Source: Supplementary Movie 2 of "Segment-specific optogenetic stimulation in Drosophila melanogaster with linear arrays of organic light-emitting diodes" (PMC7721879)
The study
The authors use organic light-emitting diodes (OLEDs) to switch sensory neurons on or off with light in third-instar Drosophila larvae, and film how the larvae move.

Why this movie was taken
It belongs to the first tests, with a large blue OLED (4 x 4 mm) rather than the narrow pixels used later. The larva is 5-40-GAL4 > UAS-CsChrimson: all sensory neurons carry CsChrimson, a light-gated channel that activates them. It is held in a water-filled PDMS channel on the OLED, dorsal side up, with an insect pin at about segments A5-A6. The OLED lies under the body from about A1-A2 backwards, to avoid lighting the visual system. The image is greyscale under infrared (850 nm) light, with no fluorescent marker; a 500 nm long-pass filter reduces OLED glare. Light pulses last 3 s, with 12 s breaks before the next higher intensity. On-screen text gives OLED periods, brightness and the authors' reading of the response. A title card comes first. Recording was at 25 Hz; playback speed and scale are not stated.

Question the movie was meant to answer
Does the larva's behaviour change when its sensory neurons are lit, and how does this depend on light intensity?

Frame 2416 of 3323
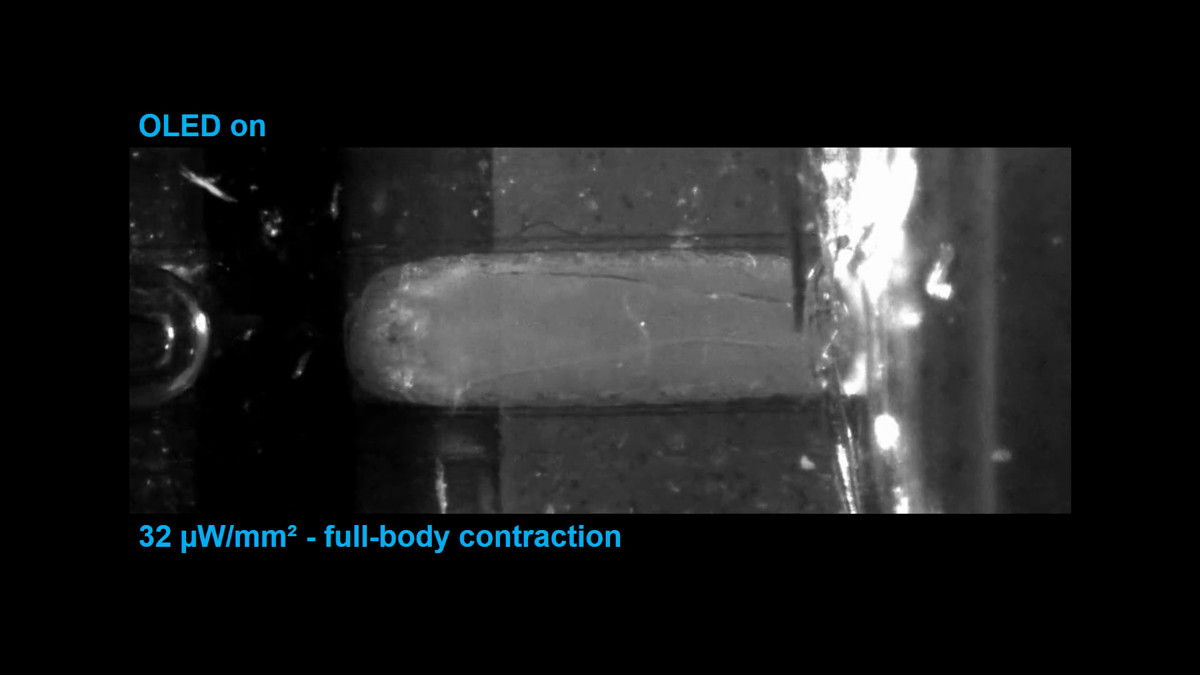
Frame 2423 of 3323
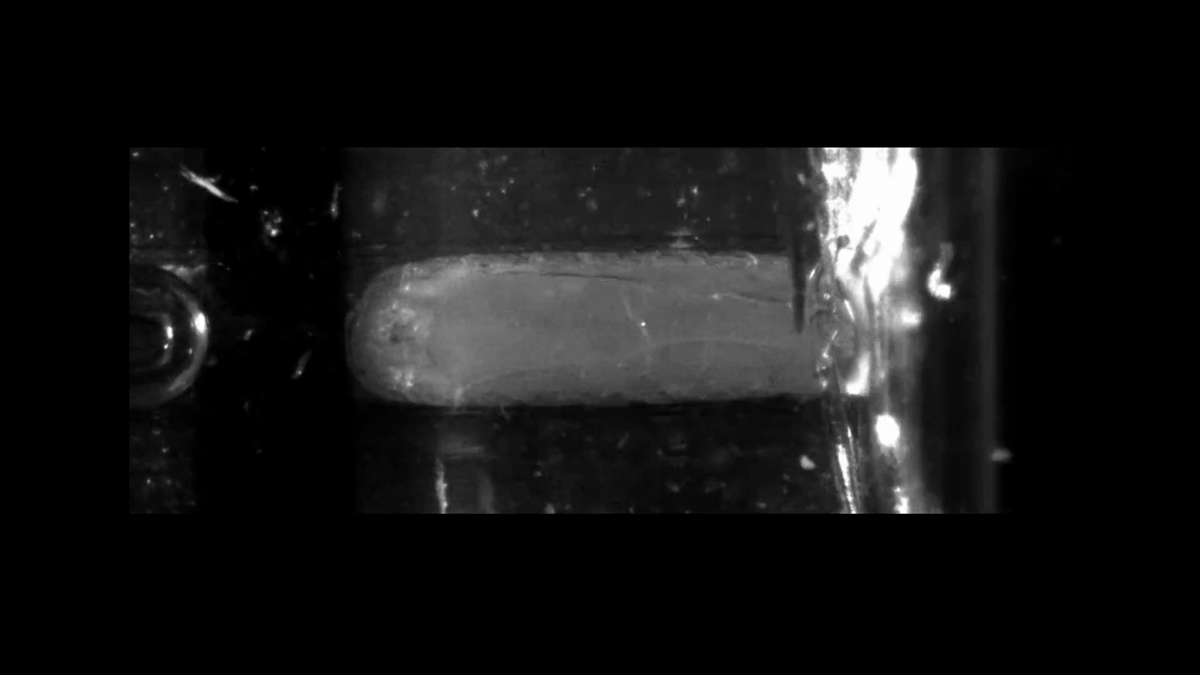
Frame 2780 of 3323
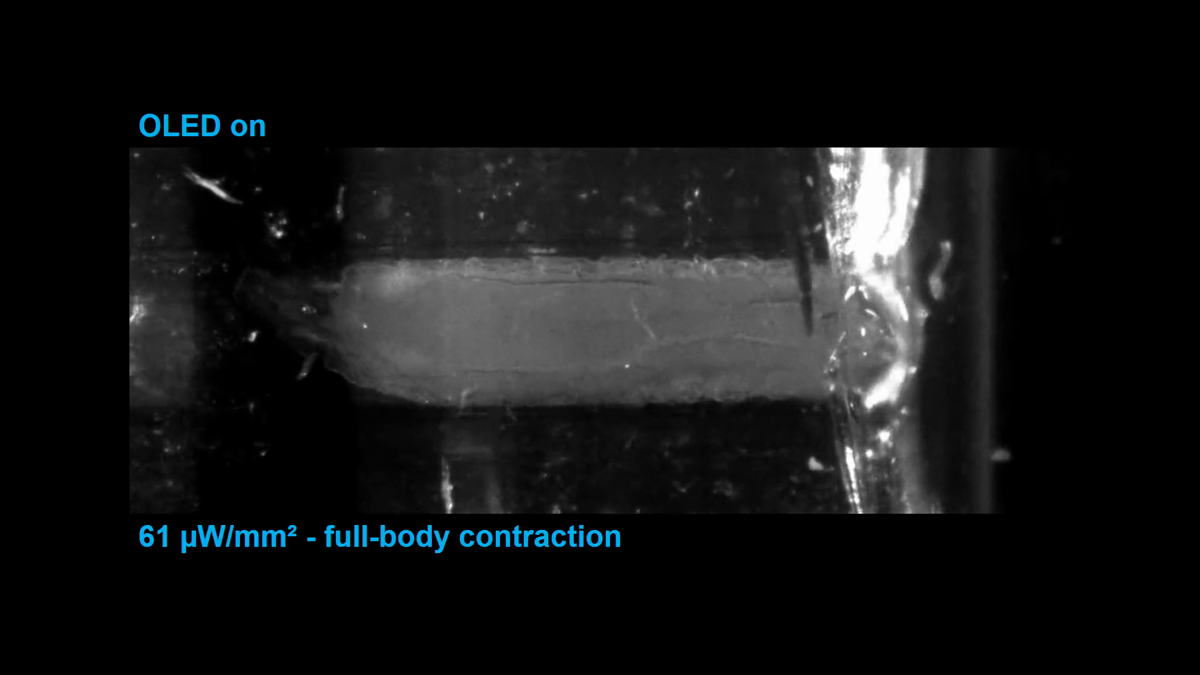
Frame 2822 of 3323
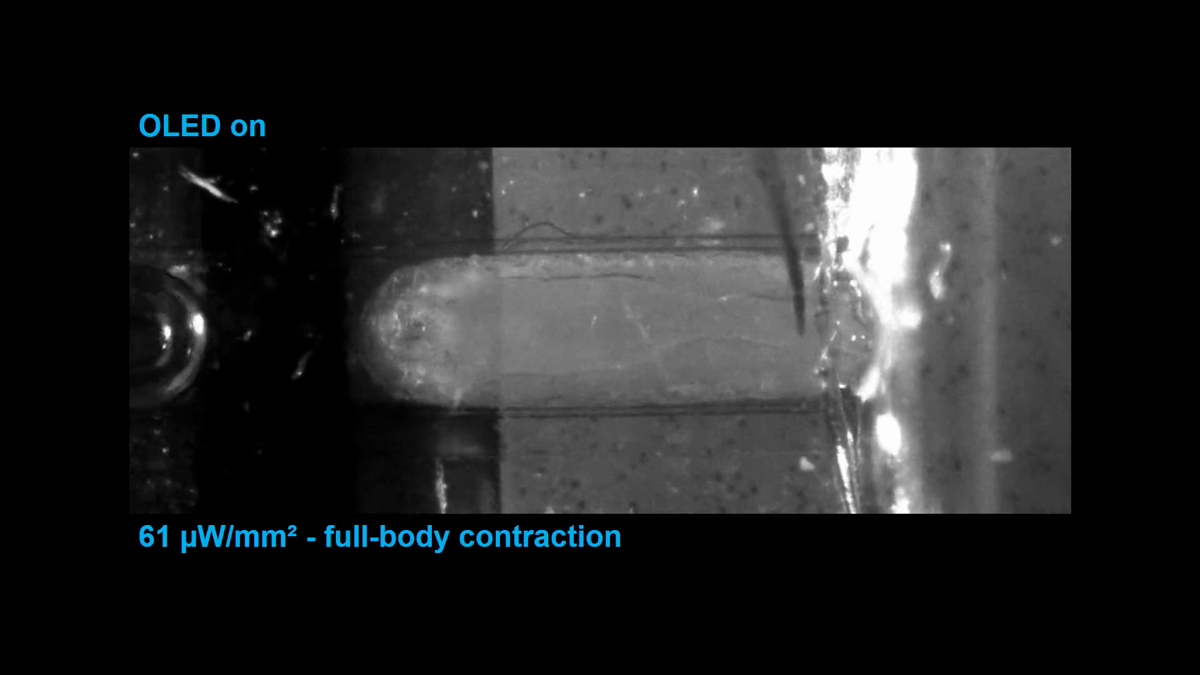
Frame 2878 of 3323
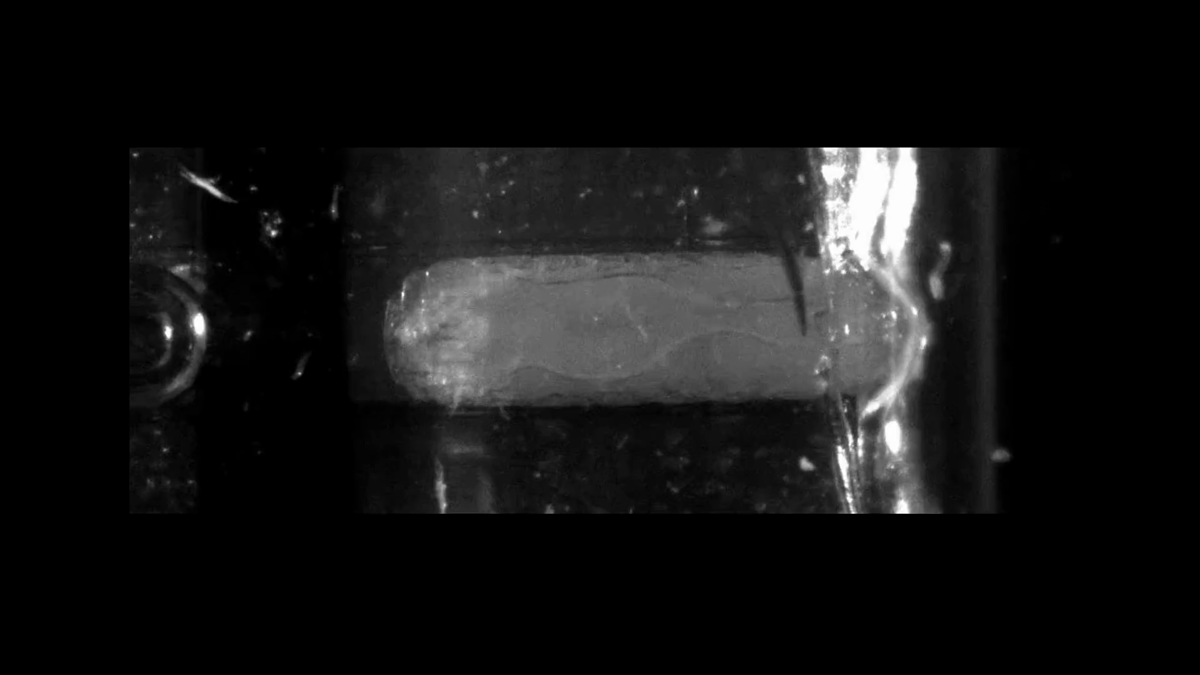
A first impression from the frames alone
At the brightest pulse the two-ended contraction splits: the tail refills under light while the front keeps tightening. Frames show both ends shortening at onset. The tail then swells past the pin and tilts it, while the front edge creeps further tailward and mid-trunk marks stay nearly still. Weaker pulses showed no such release under light. The 15 µW/mm² pulse also arrived as the head was reaching and the tail was drawing in, yet it gave a sustained hold, so stride phase alone does not explain the split. Inference: posterior drive fails through depolarisation block or adaptation in strongly lit sensory neurons, or the cord changes its output. The posture, front short and tail full, also resembles a stalled start of backward peristalsis, which in other work begins at the head. Passive inflation of a weaker tail by haemolymph from the front is a further option. The authors' single label 'full-body contraction' hides this change.

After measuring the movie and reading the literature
Brightest light: larva's tail refills, front stays clenched
In the one larva filmed, the brightest of six light pulses to its sensory neurons shortened both ends at first, but within about a second the tail swelled out again while the front kept tightening, although the authors' label calls the whole response a full-body contraction.

This rests on one pulse of six, in one larva, and that pulse was always the last. A random-order repeat, a second larva or nerve recordings would be needed to name a cause, and none exists here.

The larva's sensory neurons carry a light-gated channel, and it received six 3 s pulses of rising brightness. The authors label every pulse a full-body contraction. The last one, 61 µW/mm², is different. Both ends shorten within about half a second. From about 1 s the tail bulges out again behind the pin, and by about 1.6 s it is rounded, with more than a second of light left. Meanwhile the front is drawn about 58 px further tailward, against 27 px for the tail, and goes on tightening after the light ends. The pin shaft tilts headward as the tail fills. 

Measured the same way, tail creep under light was 0.0, 0.1, 3.4, 4.7, 4.6 and 24.6 px from the weakest to the brightest pulse; static background moved at most about 1 px. So three weaker pulses show a slight release, contrary to the first reading, but the gross refilling is unique to 61. The middle of the body is not quite still either. After light-off at 15 and 32 the larva passes through the same posture, front short and tail filling.

What drives it is inference. Front and tail move together, so displaced body contents probably matter. But at 32 µW/mm² the front shortened 20 px while the tail held, and the tail gave way mainly after light-off. I therefore favour lost tail tone plus push from the front. Against this, the front moved far more at 61, so push alone is possible. Block or adaptation of neurons, a change in the cord and fatigue would look alike. No contraction is seen travelling tailward, which makes a backward wave less likely without excluding one that stalls. Native blue-light responses, plotted for all genotypes at 61, may add head withdrawal, though the control larva shows no sustained clench.

The paper says contraction was 'typically held'; its figures score presence of a response, and length at 0.5 s at 15 µW/mm², which could not reveal this. The nearest outside paper opened, on cold-evoked contraction, reports muscle groups with different time courses and habituating interneurons, but not a refilling tail with a tightening front. It is a real, unreported detail of modest interest.

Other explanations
Causes may combine, so figures overlap.
1. Pulse order or fatigue (30%): 61 was always last, about 12 s after the previous pulse. FOR: resting tail extent had already shrunk over the film; creep appears from the third pulse on. AGAINST: creep does not grow from pulse 4 to 5. Cannot be separated from intensity.
2. Native blue-light response added (15%): FOR: Supp. Fig. 3 plots any light-induced behaviour at 100% of all five genotypes at 61, and Supp. Fig. 4 shows faster control waves at high power; the control at 61 shows brief head retractions with a full tail. AGAINST: those are brief and rhythmic, not a clench lasting over 100 frames.
3. Stalled start of a backward wave (10-15%): FOR: front short, tail full; anterior stimulation gives backward crawling or head pull in this paper. AGAINST: main compression stays headward of about x = 540 and no contraction front is seen travelling tailward to +230 frames. A wave that stalls at the first segments is not excluded.
4. Purely passive inflation, tail tone unchanged (10-15%): FOR: co-timing and larger front movement at 61. AGAINST: 32 µW/mm² (above).
5. Glare or meniscus artefact (<3%): AGAINST: outline, surface marks and pin tilt change together; null windows at 61 move 0.3-0.7 px.
6. Heating: paper's worst case 3.4 °C; not testable here, unlikely.
7. Stride phase: 15 µW/mm² also began with head out and tail full and held; one comparison only.

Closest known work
PMC7721879 (source; opened): same film; reports a held full-body contraction, and head pull or backward crawling on anterior stimulation. Differs: no front/tail split or within-pulse release.
PMC12165694 (opened, keyword passages), nearest outside the source: cold or class III activation draws head and tail to the centre; ventral muscle responses decline while dorsal ones are sustained, end segments peak about 4 s before central ones, and Basin-4 responses fall on repeated class III activation. Same kind: two-ended contraction with region-specific time courses and habituation. Left as new: tail refilling while the front keeps tightening under continued light.
PMC4938655 (opened, keyword passages): tonic rigid paralysis and other postures; no such split in passages read.
PMC12873326 (opened, keyword passages): CsChrimson larvae scored by body bending.
PMC9199175 (opened, keyword passages): hydrostatic skeleton and passive mechanics; background.
PMC7605633, PMC6097840, PMC3748116 (abstracts only): backward locomotion from aversive input or command neurons; stimulus-evoked escape behaviours.

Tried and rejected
Pin-tilt tracking failed at rows 235 and 295; row 255 and visual inspection used. Front-edge detection jumped between edges and was not relied on. A check returned nothing; a lighter version was run as a check. A tailward-travelling contraction was looked for at 61 and not found; the same kymographs show ordinary crawling before the first pulse and in the control. Glare and splice artefacts rejected. Searches on depolarisation block, head retraction, class III contraction and fluid coupling gave no matching split; they cover openly licensed titles and abstracts only. A smooth dose-dependence of tail creep was considered and rejected: 3.4, 4.7, 4.6 px at 9, 15, 32.

